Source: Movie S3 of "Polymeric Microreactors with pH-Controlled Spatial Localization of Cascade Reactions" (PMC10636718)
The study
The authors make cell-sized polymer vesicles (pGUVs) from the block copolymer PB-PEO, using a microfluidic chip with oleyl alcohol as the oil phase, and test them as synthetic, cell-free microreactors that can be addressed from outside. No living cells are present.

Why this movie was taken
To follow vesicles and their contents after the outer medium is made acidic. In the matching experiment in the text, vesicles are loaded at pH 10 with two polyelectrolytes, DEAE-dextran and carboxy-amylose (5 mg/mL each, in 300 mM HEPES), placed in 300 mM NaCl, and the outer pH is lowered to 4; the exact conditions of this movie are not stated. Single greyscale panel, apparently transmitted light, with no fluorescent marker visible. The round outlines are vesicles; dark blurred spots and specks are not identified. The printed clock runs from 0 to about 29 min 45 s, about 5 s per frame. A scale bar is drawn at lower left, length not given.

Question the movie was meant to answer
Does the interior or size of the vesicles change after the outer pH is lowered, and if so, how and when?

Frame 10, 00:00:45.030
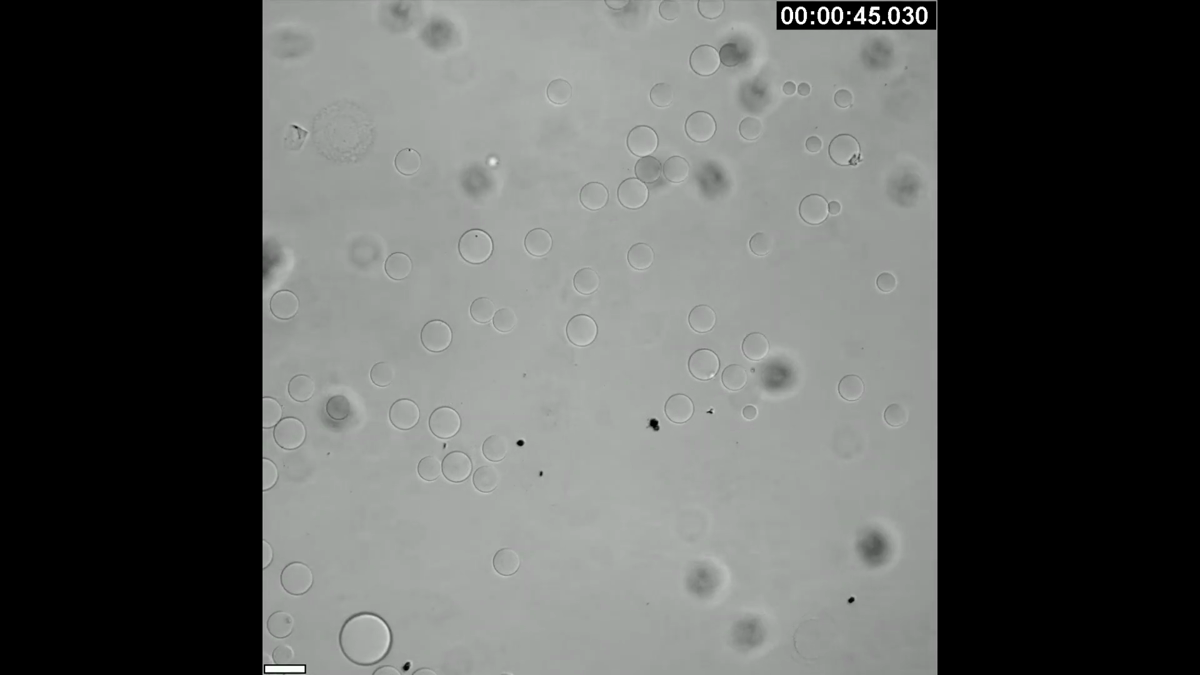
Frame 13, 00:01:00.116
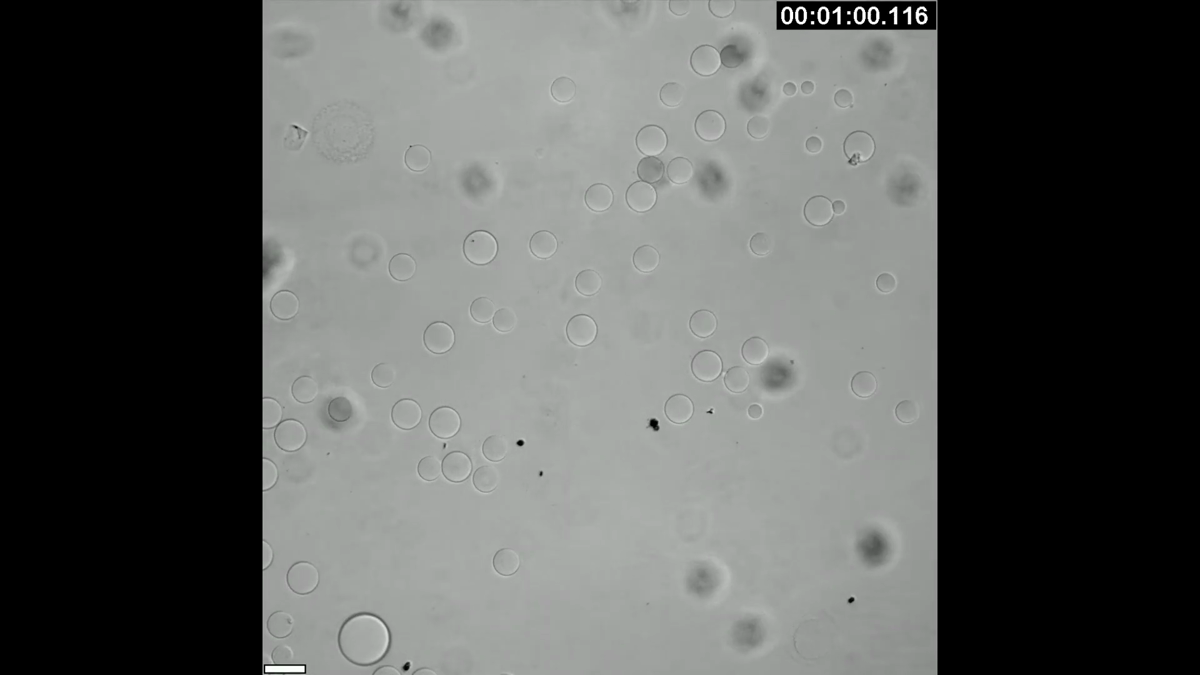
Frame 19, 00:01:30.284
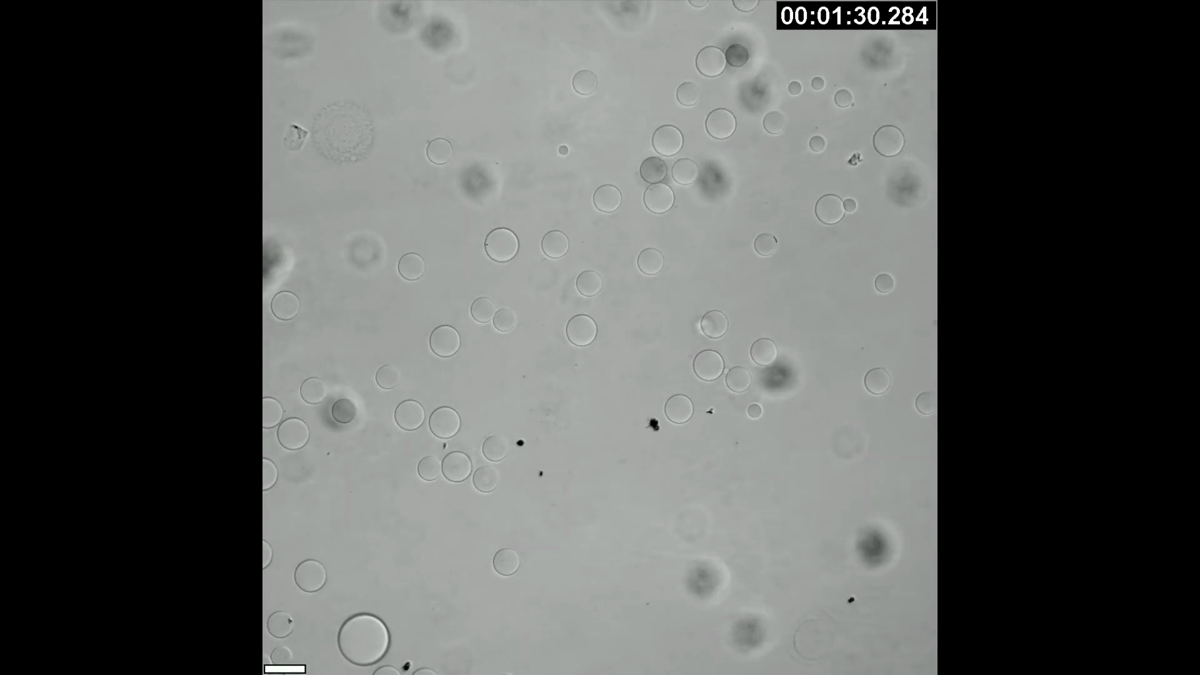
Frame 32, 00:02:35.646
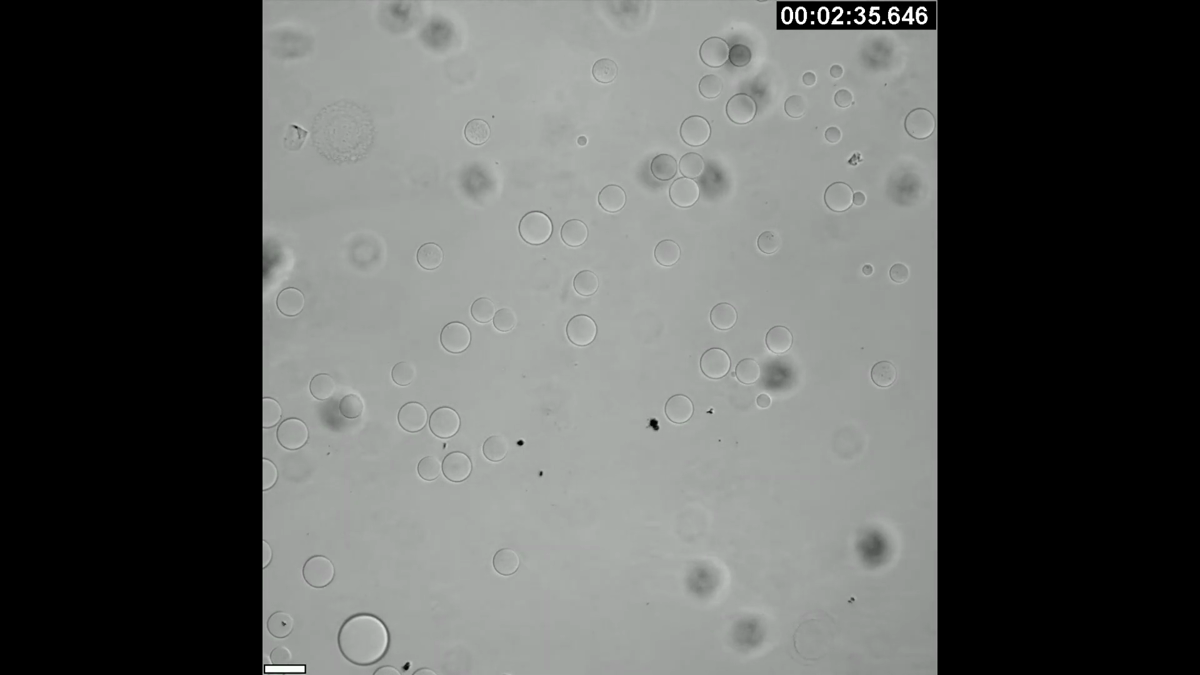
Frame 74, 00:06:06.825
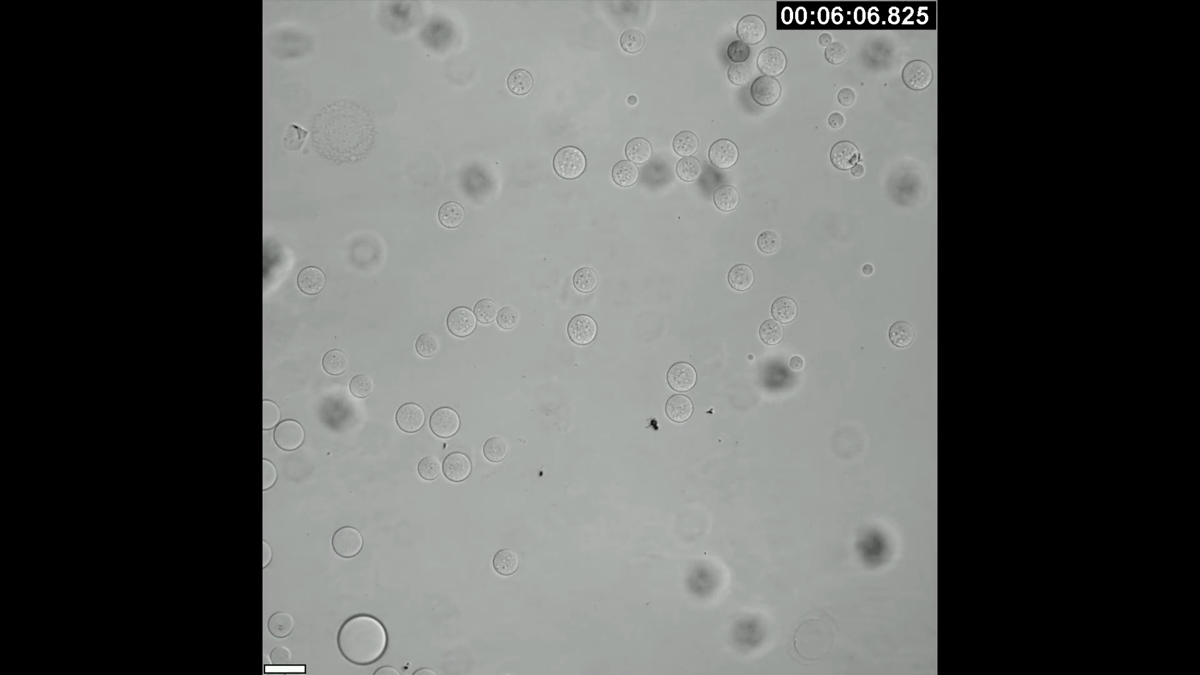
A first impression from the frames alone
Condensation onset looks like a front crossing the field, ordered by position more than by size. In the close-ups at 4:06 the upper loose vesicles, including a large one, and the small settled pair are grainy. The large row vesicle and several small vesicles below it are still even. By 5:01 the row is grainy, by 5:51 the lower touching pair is, by about 6:47 the left-edge shell is, and the largest at the bottom starts at about 7:10. The large upper shell responding before smaller shells lower down argues against membrane area per volume as the main control. It suggests acid arrives as a front (inference). Shrinkage started in all tracked shells by 0:45, so the osmotic change and the condensation trigger appear to arrive separately. The notes mention uneven arrival but not this spatial order.

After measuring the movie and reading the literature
Acid-triggered droplets appear region by region, mostly left
When acid is added, the synthetic vesicles in the left half of the view turn grainy inside one region after another, from top to bottom left over about five minutes, and where a vesicle sits predicts its timing much better than how big it is; in the right half no such order could be shown.

Seen. In the acid movie 33 vesicles could be tracked and timed by the first lasting rise of lumen texture. In the left half (21 vesicles) grains appear at the top at 2.2 min and reach the lower left corner at about 7 min. Position explains 75% of the variance there and 60% over the whole field, against 17-23% for radius. Of all 33, 29 fall on the early or late side that the position plane predicts. Small vesicles in the lower left corner start within about half a minute of the largest one. So the first reader is right that size is not the main control.

Limits. In the right half (12 vesicles, narrower range) no order could be shown, so the claim is for the left half, where the reader placed it. The map is curved, loose vesicles drift against the order, and a few miss the settled plane by 2 min. 'Front' is too strong. A small size delay remains with a linear map (p=0.036) and vanishes with a curved one. Neighbour count also keeps some predictive value.

Cause, untested. The most ordinary account is that added acid reaches parts of the dish at different times. Shading crossing the field in the first 45 s fits recent mixing. In the base movie of an overlapping field, dissolution is also ordered by position but in reverse: the S3 plane correlates with S4 dissolution time at -0.60 in 31 vesicles. That speaks against a fixed optical bias and against permanent vesicle differences, although only 7 vesicles could be matched one to one and they showed nothing either way. An outer pH dye and a second addition side are the missing tests.

Shrinkage. 22 of 23 well-fitted vesicles had lost over 1% of radius before grains, and 14 of 23 more than half of the loss reached by frame 126. This sits awkwardly with the paper's view that coacervation drives the shrinkage, but condensation below optical resolution could start earlier. 'All by 0:45' is not supported: 19 of 23, near fit noise.

Paper and field. The paper gives detection at 5 min and mean sizes; Figures 2, 3, 5, S20 and S21 show no per-vesicle onset. Asynchronous onset in liposomes is known and was called random; fronts patterning coacervates are known. What is left is modest: part of the onset spread in such assays can be delivery time, not membrane transport.

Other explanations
1) Size as main cause, about 5%: radius alone R2 0.17-0.23; given position |t| 2.2, p=0.036. A real minor effect is possible. 2) Local crowding depleting acid, about 15% as main cause: neighbour count alone R2 0.00, but beside linear position t=3.4, LOO 0.63, and beside the curved map still t=2.5, LOO 0.76 against 0.74. This goes partly against pure delivery. 3) Vesicle identity (permeability, loading) clustered in space, about 8%: 7 one-to-one matches across S3 and S4 give rho -0.11, p=0.81, so neither supported nor excluded; the reversed spatial order speaks against it, but dissolution may have a different threshold. 4) Detection artefact, about 2%: threshold-independent, visible in crops.

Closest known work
Nearest: PMC6470218 (opened): ATP-triggered coacervation in liposomes did not start simultaneously; onset 'randomly distributed' over about 10 min. Same: asynchronous onset under an outside trigger. New here: in one field of polymer vesicles the spread is largely spatial (21 left-half vesicles). PMC6658542 (opened): edge-injected morphogen gives a near-planar front patterning coacervate droplets; same principle, but deliberate, membrane-free and without pH. PMC7187140 (opened) and PMC9440086 (opened): pH-triggered coacervates in vesicles, no spatial order in the passages read. PMC10636718 is the source (opened).

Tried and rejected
Early Hough linkage lost tracks or mixed neighbours; replaced by a ring-score tracker checked in crops. Displacement as predictor of early onset: Spearman -0.45, nothing beyond position. Shrinkage as marker of the same arrival: rho 0.00 with onset in 24 vesicles, though its regression on x and y was significant (t 4.1, 3.7), so shrinkage has a spatial pattern of its own that I did not resolve. First S3-S4 matching (12, some duplicated) replaced by 7 one-to-one matches. A permutation in a check for radius used total R2 and is not a valid partial test; replaced in a check. S5 texture regression rejected as confounded. Ring fits that jumped were left out of shrinkage counts.

